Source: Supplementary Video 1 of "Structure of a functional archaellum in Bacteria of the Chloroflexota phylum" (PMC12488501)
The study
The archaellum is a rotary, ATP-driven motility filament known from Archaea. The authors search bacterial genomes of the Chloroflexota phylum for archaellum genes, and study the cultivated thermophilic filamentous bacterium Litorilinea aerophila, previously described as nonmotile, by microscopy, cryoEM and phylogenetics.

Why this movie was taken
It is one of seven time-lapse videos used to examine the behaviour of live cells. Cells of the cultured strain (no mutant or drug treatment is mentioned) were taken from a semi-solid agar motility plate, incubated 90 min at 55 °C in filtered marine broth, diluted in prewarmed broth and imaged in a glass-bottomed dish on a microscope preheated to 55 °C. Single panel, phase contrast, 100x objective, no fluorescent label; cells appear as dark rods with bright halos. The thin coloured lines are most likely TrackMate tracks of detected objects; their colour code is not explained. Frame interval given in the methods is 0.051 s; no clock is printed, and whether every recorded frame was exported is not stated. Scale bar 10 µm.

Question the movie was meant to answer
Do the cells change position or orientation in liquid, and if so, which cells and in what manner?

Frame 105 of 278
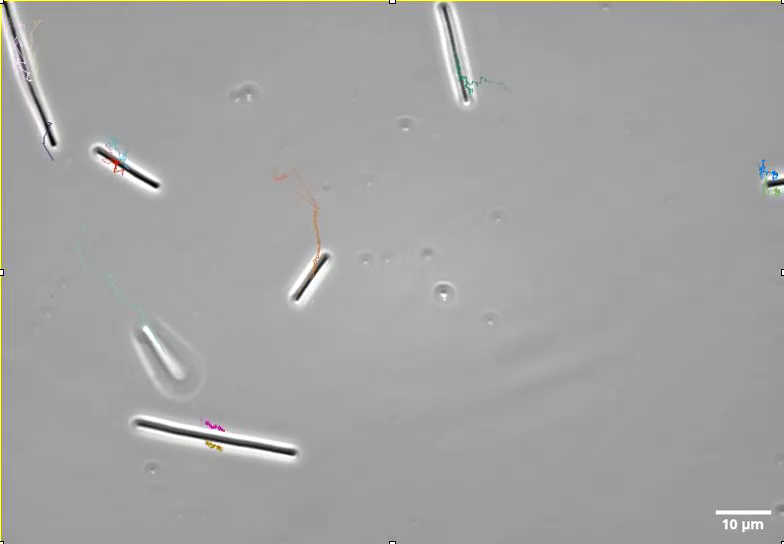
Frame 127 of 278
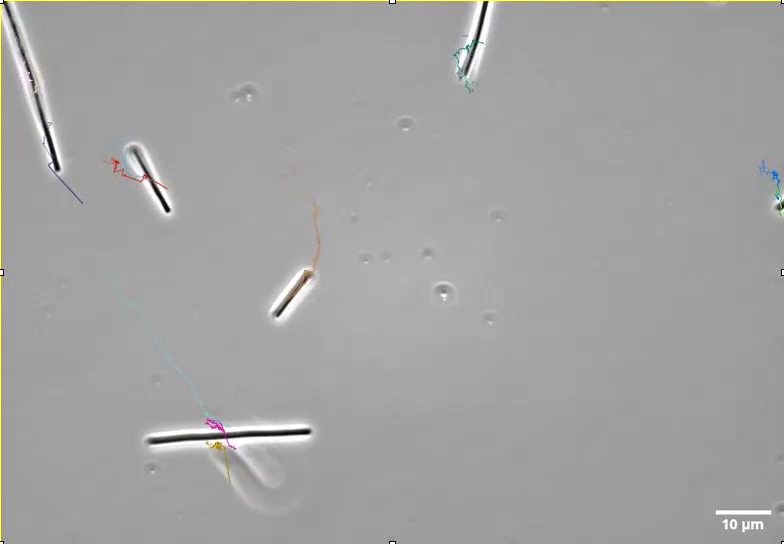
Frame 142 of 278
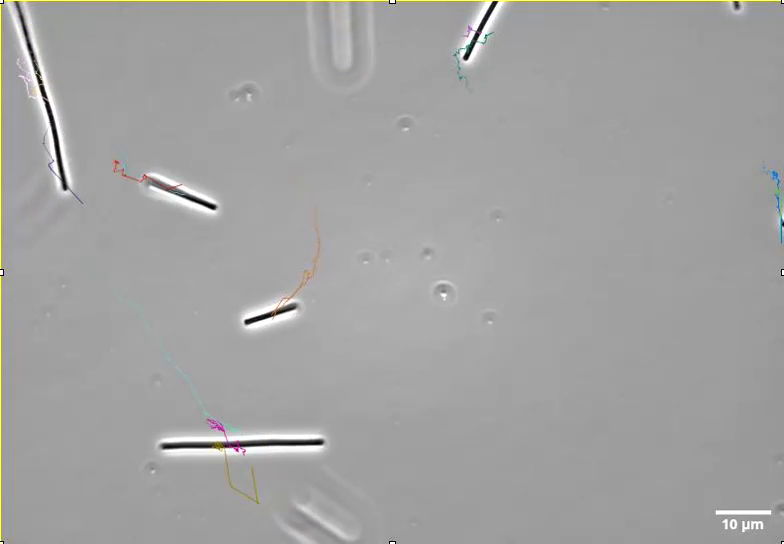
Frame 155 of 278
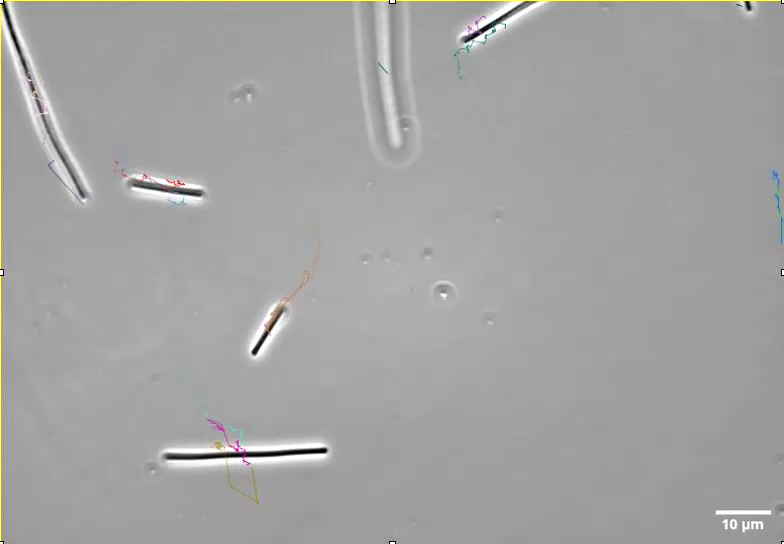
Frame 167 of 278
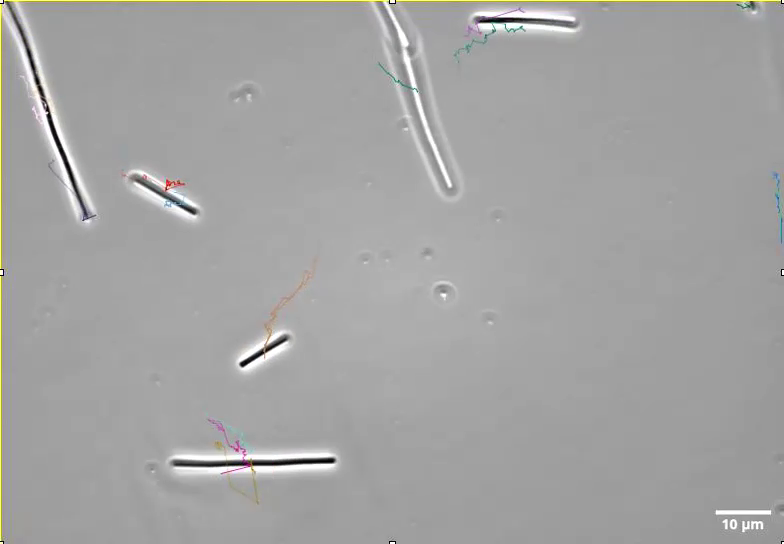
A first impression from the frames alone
The longest body cycles through bow, S and opposite bow while advancing, as a permanently twisted, bent body rolling in one sense would. Seen: the bow changes side repeatedly with S shapes between, and the ends and middle pale and sharpen in turn, while the same end advances several µm per cycle. The notes time a cycle at roughly 1.2-1.4 s nominal. Known: a rotating filament must be balanced by body counter-rotation. Inference: a multicellular chain seems to transmit torque as one stiff body with a fixed three-dimensional bend, so body roll may be readable without seeing the filament. A twisted body might itself add corkscrew thrust, which could help explain why this very long rod still travels. A travelling active bend could look similar.

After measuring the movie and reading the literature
One long bent chain rolls while it swims
In one swimming chain of bacterial cells about 52 µm long, the bends stay at fixed places on the body but flip from side to side about every 1.3 s (nominal), as they would on a bent stick rolling about its length.

Some tests cannot be made here: there is no surface mark, labelled archaellum, depth calibration or dead-cell control, and Video 7, which the source paper cites for body rotation, was not opened. So the cause of the motion is inferred.

What is seen concerns one filament. It is about 52 µm long, enters at the upper left and keeps the same end in front. Its midline carries two bends, near 15 µm and 36-40 µm from the leading end. They stay in place while their direction reverses. The front bend completes about seven cycles averaging 26 frames, 1.33 s nominal, though single cycles range from 20 to 33. In the last three cycles, when both bends are in view, the rear one runs a quarter cycle ahead, giving the bow, S and opposite bow. Two shape modes hold 98% of the variance and their phase goes forward in 97% of steps over 2.5 turns. In 6 of 7 cycles the middle pales a quarter cycle away from the sideways bend, as expected if it is then moving in depth. The chain advances 7.2 µm per turn. A fixed bent body rolling one way fits all this.

In other movies, two of three long filaments measured also flip. In Video 3 the flips stop for about 20 frames when the filament stalls, then both resume, a single event that contact could explain. Its two bends are nearly in antiphase and its rhythm fades after one cycle. Video 2 has a 7.7-frame cycle dominated by one mode. Neither shows one-way rotation by itself. A 63 µm filament in Video 4 neither advances nor changes shape, but may be stuck.

Counter-rotation to rotating polar archaella is the simplest cause. Active bending in three dimensions under a non-turning surface would look the same in silhouette.

The first reader's suggestion that the twisted body adds corkscrew thrust fails in the one filament where twist could be measured. The rear leads, so the apparent wave runs toward the front, which by slender-body theory should oppose progress. Advance per turn also differs several-fold among three filaments.

The source paper already reports slow body rotation in this species, citing Videos 3 and 7, and says mainly shorter cells moved directionally. Its Fig. 4 shows polar archaella but no rotation. What remains new is the measured roll of one very long chain in Video 1 and the joint stop in Video 3. Since a rotary swimmer must counter-rotate, this is a well-measured case of an expected behaviour.

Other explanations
Planar travelling wave: about 2%. For: a phase lag between bends. Against: bends do not travel; paling in depth.
Active 3D bending with a non-rotating surface: about 5%. For: same silhouette, no surface mark to exclude it. Against: bends localised at fixed positions.
Passive roll or drift in flow: about 4%. For: no dead-cell control. Against: advance is along the body axis (5.5 against 0.55 µm/s sideways), and in one Video 3 stall roll and advance stop together. Contact with nearby filaments could cause both stops.
Thermal rolling or flexing, or tracking and focus artefact: about 1%. For: cycle length varies 20-33 frames and one cycle is contaminated. Against: about seven regular reversals, visible by eye.

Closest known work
Nearest: PMC12488501, the source paper (opened, keyword passages). Same: slow body rotation of L. aerophila, including Video 3. Left as new: a measured roll period, fixed bend positions and the lag between bends in one 52 µm filament of Video 1, and one joint stop of flipping and advance in Video 3.
PMC13319060 (opened, keyword passages): same species, multicellular filaments in a shared outer layer, archaellum anchoring; no body roll in those passages.
Abstracts only, not opened: PMC6534597 (Halobacterium archaellum motor torque); PMC5435708 (elongated E. coli swim; turning angles); PMC9241836 (elongated swimming Enterobacter); PMC13554207 (curved and straight Vibrio swim alike in liquid); PMC5308837 (chiral shape and rotation in trypanosomes).
The search was limited to openly licensed papers and ten queries, so earlier reports of rolling filaments may be missed.

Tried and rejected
Traces of the 29-32 µm bottom rod in Video 1 and the bent, nonmoving filament in Video 2 merged with neighbours or overlay; neither is used, so a nonmoving control within the same movie is missing. The bottom rod showed no autocorrelation peak, but its trace is unreliable. Video 2: 7.7-frame cycle, no net twist. Video 3: bends near antiphase, autocorrelation weak after one cycle. Scaling of roll with advance across filaments: not found. Absolute handedness: not attempted, defocus sign uncalibrated.

